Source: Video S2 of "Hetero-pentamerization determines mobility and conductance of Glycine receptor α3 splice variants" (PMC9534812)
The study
The authors express fluorescently tagged α3 glycine receptors, five-subunit chloride channels with a long (L) and a short (K) splice variant, in HEK293 cells. They use fluorescence imaging and patch clamp to study how the receptors assemble, move and conduct.

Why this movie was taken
It illustrates image masking for raster image correlation spectroscopy, which derives molecular brightness and diffusion from intensity fluctuations. A live HEK293 cell expresses GlyR-α3L tagged with eGFP (shown in grey) at an intermediate level. It is a single-panel confocal view focused on the bottom membrane, at 37 °C. The red tint is an analysis overlay, not a second fluorophore; it appears to mark pixels left out of the analysis: the area outside the hand-drawn cell outline and high-intensity regions picked by a threshold in each frame. Frames are 256 × 256 pixels, 50 nm per pixel; the scale bar is probably 10 µm. One scan takes 1.26 s, but the interval between the frames shown is not stated.

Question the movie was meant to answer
How is receptor fluorescence distributed in the membrane over time, and which pixels does the mask select in each frame?

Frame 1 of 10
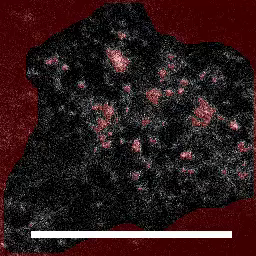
The cell is carrying its α3L glycine receptors in two pools on or just above its bottom membrane: a sparse, dispersed pool and a set of dense local accumulations. Each receptor is a ring of five subunits around a chloride pore, assembled in the ER and delivered to the surface by vesicles; with every subunit tagged, a complete pentamer carries up to five eGFPs. In earlier work on HEK293 cells, α3L, whose intracellular loop has an insert that α3K lacks, tended to cluster, whereas α3K stayed diffuse.

Here the dispersed receptors give a faint, grainy signal, much of it photon noise. The accumulations range from near-diffraction-limited spots to irregular patches about 1 µm across, and are concentrated in the central and upper parts of the footprint, with few in the lower-left lobe. The small spots could be membrane clusters or vesicles close to the membrane; the larger patches may be clusters or ER-related compartments, since the confocal section also collects light from just inside the cell.

Correlation analysis will read diffusion and subunit number from mobile receptors, so the mask removes these bright, probably slower structures and everything outside the outline, including signal probably from neighbouring cells. One frame cannot show movement.

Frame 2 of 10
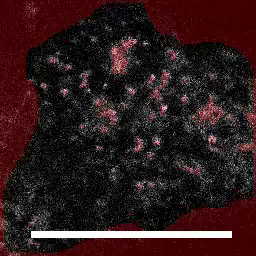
The receptor-rich structures are mobile and change shape, but the large and small ones behave differently. The upper and right-hand patches shift by less than about 0.4 µm while remodelling: the upper one now has an arm of about 0.7 µm, and the right-hand one has a new outline. The compact central patch has given way to a thinner structure that seems to link up with a neighbouring spot, and the irregular patch left of centre has broken into smaller pieces. Branching shapes that stay near one site fit ER-related or endosomal membrane just inside the cell better than rigid surface clusters, though fusing and splitting clusters could look similar.

Most small spots can't be paired confidently with earlier ones. Vesicles carried along the cytoskeleton or moving in and out of the focal section would do this, as would drifting clusters, and with the interval unknown no speed follows.

The dispersed pool shows no clear net change. Because the bright structures move, the threshold has to be reapplied in each frame; a fixed mask would let them back into the analysis and distort the brightness and diffusion estimates.

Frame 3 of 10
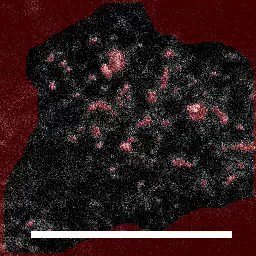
The receptor-rich compartments keep remodelling, and several now look like short tubules beside rounder bodies. The upper patch has lost its arm and carries a rounded lobe on the opposite side. The right-hand patch has gone from ragged to compact and brighter, its centre displaced by about 0.7 µm, with a separate curved element about 0.9 µm long beside it, which may have split off or moved into the section. Left of centre, the broken patch is now a thin arc. In the centre, the linked pair has separated into an upper rod and a compact lower body.

Isolated bodies that extend and shed tubules are probably endosomal or secretory carriers pulled along the cytoskeleton, though ER rising into focus could look similar.

Small spots remain hard to pair, and the dispersed pool and sparse lower-left lobe show no clear net change. The mask follows the new shapes, excluding this transport-like motion from the diffusion estimate.

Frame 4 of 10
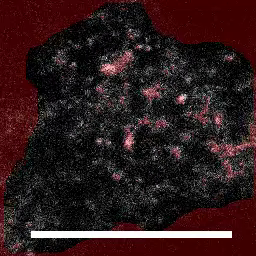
The receptor-rich compartments are turning over within the section, so only a few can be followed from the previous frame. The upper patch can: its two lobes have become one slanting band about 1.7 µm long, brightest at its lower end. The compact central body also persists, now with short branches, and a small body below the centre has probably brightened into an upright rod about 1 µm long. The compact right-hand patch has gone, leaving thin, branched fragments near its site and a small bright body about 1 µm away, which could be a piece that broke off or a separate vesicle entering focus. The arc left of centre and the rod above the central body are also lost, probably out of the section rather than dispersed.

At the right margin, the short tubule has become a longer, branching one. That supports ER or tubular endosomes there more than the isolated carriers I favoured last time.

The dispersed pool shows no clear net change. The mask follows the new shapes but leaves a bright rim on the small body, so some concentrated receptor still enters the analysis.

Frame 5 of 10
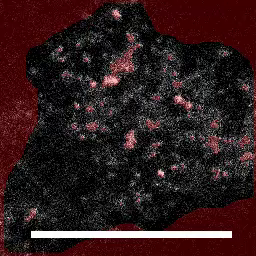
The upper receptor-rich compartment is being drawn out, as if motors were pulling its membrane in opposite directions. Its bright lower end now lies about 0.6 µm further down as a compact body, joined by a narrow bridge to a dimmer patch whose thin tail reaches up and right, about 2.7 µm in all. That resembles a tubulating endosome or secretory carrier approaching fission, though two overlapping compartments moving apart could look the same.

Other structures behave differently. The upright rod near the centre and the small bright body to its upper right keep their places, the latter now with a neighbouring lobe. The branching tubule at the right margin now appears as separate pieces with faint traces between them, from either breakage or segments leaving the focal section.

Bright bodies newly visible at the upper tip and in the lower-left lobe probably moved into view. The mask picks them up; the dispersed pool shows no clear net change.

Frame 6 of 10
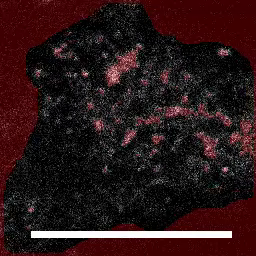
The cell's dispersed receptor signal is dimmer for the first time, by about a fifth overall. Signal from the neighbouring cells drops at the same time, while the upper compartment loses only about a tenth, so a slight upward shift of focus away from the bottom membrane is a likelier cause than receptor loss; bleaching would have to be sudden. The mask cutoff appears to fall with the frame's mean, so dimmer membrane is now picked up.

Receptor-rich membrane is strung out in a shallow arc, about 5 µm long, right of centre. Signal stays roughly twice its surroundings along the whole arc, so the mask's gaps are not proven breaks. The bright two-lobed body that had held its place there is gone as a compact structure. It may have been drawn out along a microtubule and joined in line with neighbouring pieces, including the V-shaped one to its left; an ER or endosomal tubule rising into the section would look the same. Either fits intracellular membrane better than a surface cluster.

The upper compartment did not divide: its bright end and dimmer patch are again broadly joined, so the approaching fission I suggested is not supported. The central rod has tilted and thinned. A patch low on the right, separate from the right-hand one lost earlier, persists with a new upward arm. The body at the upper tip has disappeared, and only small spots remain in the lower-left lobe.

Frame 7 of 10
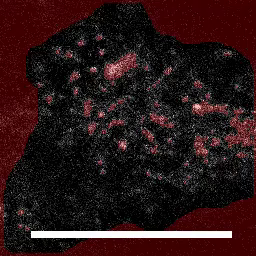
The receptor-rich arc has not lasted as one structure, which suggests a brief alignment of carriers or a tubule that broke or left the section. Its middle stretch is now back at the level of its surroundings for about 1 µm. On the right lies a thick rod about 1.8 µm long, with a bright head at its inner end and a dimmer tail. A shorter slanting piece lies to the left. A head with a tail fits a vesicle-tubule carrier, or a tubule retracting into a bulb, though a new structure entering focus could look the same.

At the right margin, the separate pieces have given way to a broad, branching mass. Total receptor signal there has not risen, so this is probably ER or endosomal membrane rearranging rather than accumulating. The upper compartment has lost its tail and become a compact band, again without dividing, and the patch low on the right persists without its arm.

The dispersed pool dims by about another tenth and is now some 30% below its level before the drop, again most simply a focus effect. The mask picks out more small spots in the upper left; its lower cutoff explains part of this, and passing vesicles or clusters may explain the rest.

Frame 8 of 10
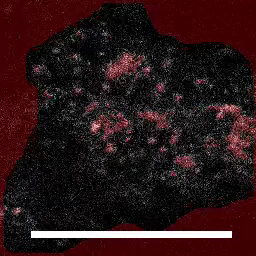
Receptor-rich membrane is joining up in two places, more like a connected tubular network than a set of separate carriers. On the right, the rod's bright inner head is gone. A thinner band about 1.5 µm long now lies nearer the margin and hooks into the branching mass, which has extended downward; total signal at the margin is up by about a fifth. The rod may have been pulled outward and merged with the mass, though a different tubule rising into focus could look the same. Either way, the retraction into a bulb I suggested last time is not supported.

Left of centre, separate short pieces have given way to an open mesh about 1.8 µm across with a bright body at its edge, probably ER or tubular endosomes.

The upper compartment and the slanting central piece persist with altered outlines. The patch low on the right is gone from its site; a similar body about 1 µm away, down and toward the centre, may be the same one displaced.

Fewer small spots are masked in the upper left, and some faint ones stay in the analysis. The dispersed pool has stopped dimming and stays well below its level in the first five frames.

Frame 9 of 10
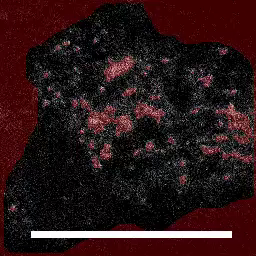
The receptor-rich membrane left of centre has gathered into larger, more continuous bodies, while the mass at the right margin has come apart. The open mesh is now two broad, blocky bodies, about 2.3 µm across in all, with the brightest part close to where the mesh's bright body lay. The bridge between them barely exceeds the mask cutoff, so they may not be truly joined. Signal in this area is up by about a sixth: endosomes clustering or fusing, or tubular ER widening into a sheet, could produce this, but so could membrane settling more fully into the focal section.

At the right margin, the lower part of the mass has given way to several short, roughly parallel strips, so the connected network I proposed there is either short-lived or only intermittently in focus. Total signal there is unchanged, which fits rearrangement better than loss. The upper compartment and the central slanting piece persist, the latter thicker. The body I suggested was the displaced patch from low on the right is gone, leaving only small spots nearby, so that identity can't be tested.

The mask follows these shapes. The dispersed pool stays dim overall, and dims further in the lower-left lobe.

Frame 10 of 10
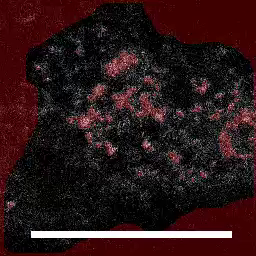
The receptor-rich bodies left of centre have come apart again, so the fusion or sheet formation I considered last time was at most brief, or was membrane passing through focus. The left body is smaller and more broken, with its brightest part about 0.5 µm further out. The right body has left its site, and a branched patch now lies about 1.2 µm above it; it may have moved there, perhaps joining a small piece nearby, or risen into the section.

At the right margin, the mass and strips have given way to an arc about 2 µm tall around a dim interior. This could be looped ER or endosomal tubules, or membrane around a vacuole; the outline cuts it off, so closure can't be judged.

The upper compartment persists, and the central slanting piece is now bent, with a bright lower end. The mask follows these shapes but leaves some bright rims in the analysis. The dispersed pool recovers slightly, by about a tenth, but remains about a fifth below its level in the first five frames.

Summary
HEK293 cells assemble α3L glycine receptors as pentamers in the ER and send them to the surface in vesicles. This cell holds its eGFP-tagged receptors in a faint, dispersed pool and in dense accumulations on or just above the bottom membrane. The interval is unknown, so I give times as frames. In frame 1 the accumulations are spots and patches up to about 1.5 µm long. By frame 3 several look tubular, and in frame 6 pieces line up in an arc about 5 µm long, which is lost by frame 7. Membrane at the right margin becomes a branching mass (frames 7–8), breaks into strips (9), then appears as an arc around a dim interior (10). An open mesh left of centre (8) becomes blocky bodies (9) that come apart (10). The upper compartment changes shape but persists throughout. Much of this probably reflects ER, endosomes or carriers moving through the focal section, although surface clusters may contribute. The dispersed pool is steady in frames 1–5, drops by about a fifth at frame 6 and stays about 20–30% lower, most in the lower-left lobe and along the lower edge.

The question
The movie answers this partly. In every frame, receptor fluorescence is uneven: faint and grainy across the footprint, with dense structures mainly in its upper and central parts and toward the right margin, and few in the lower-left lobe. The mask removes the area outside a fixed outline and the brightest structures, and its inner part follows them as they change (compare frames 1, 3, 6, 8 and 10). It takes about 5% of the footprint in frames 1–5 and 6–8% afterwards. Its cutoff is not fixed: it appears to stay near 2.4 times each frame's mean, so it falls when the cell dims. A related α3 receptor protocol likewise excludes small regions brighter than a multiple of the mean, three-fold there (PMC7066057). The mask leaves some faint spots (8) and bright rims (4, 10) in the analysis. With about one photon count per pixel, fine edges and gaps in it are partly noise, but noise alone is too small to explain the changes between frames. How much signal lies in the plasma membrane is not clear, because intracellular membrane may share the section and no membrane marker is shown. The movie itself gives no diffusion or brightness values.

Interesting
1. The upper compartment's centre stays within about 0.7 µm through all ten frames while most neighbours come and go. It could be a tethered endosome or an ER–plasma membrane contact site. I am confident that it persists, but not of its identity. ER, endosome and contact-site markers, with TIRF imaging, would test this.

2. The mask covers more area in frames 7–10 than in frames 1–5, but this is not receptor accumulating: at one fixed cutoff the bright area falls, from 4.4–5.2% to 2.5–3.7% of the footprint. The dispersed pool dims more than the compact structures, and neighbouring cells dim at the same frame, which fits an upward drift of focus; bleaching may contribute. I am confident in the dimming and moderately so in focus as its cause. Focus-locked imaging with a bleaching control would separate these.

3. The lower-left lobe holds few accumulations throughout. Carriers may rarely enter it, perhaps because it is thin or has few microtubules. I am fairly sure of the pattern in this cell only. Imaging more cells with labelled microtubules, with and without nocodazole, and photobleaching the lobe to follow receptor re-entry would test delivery.

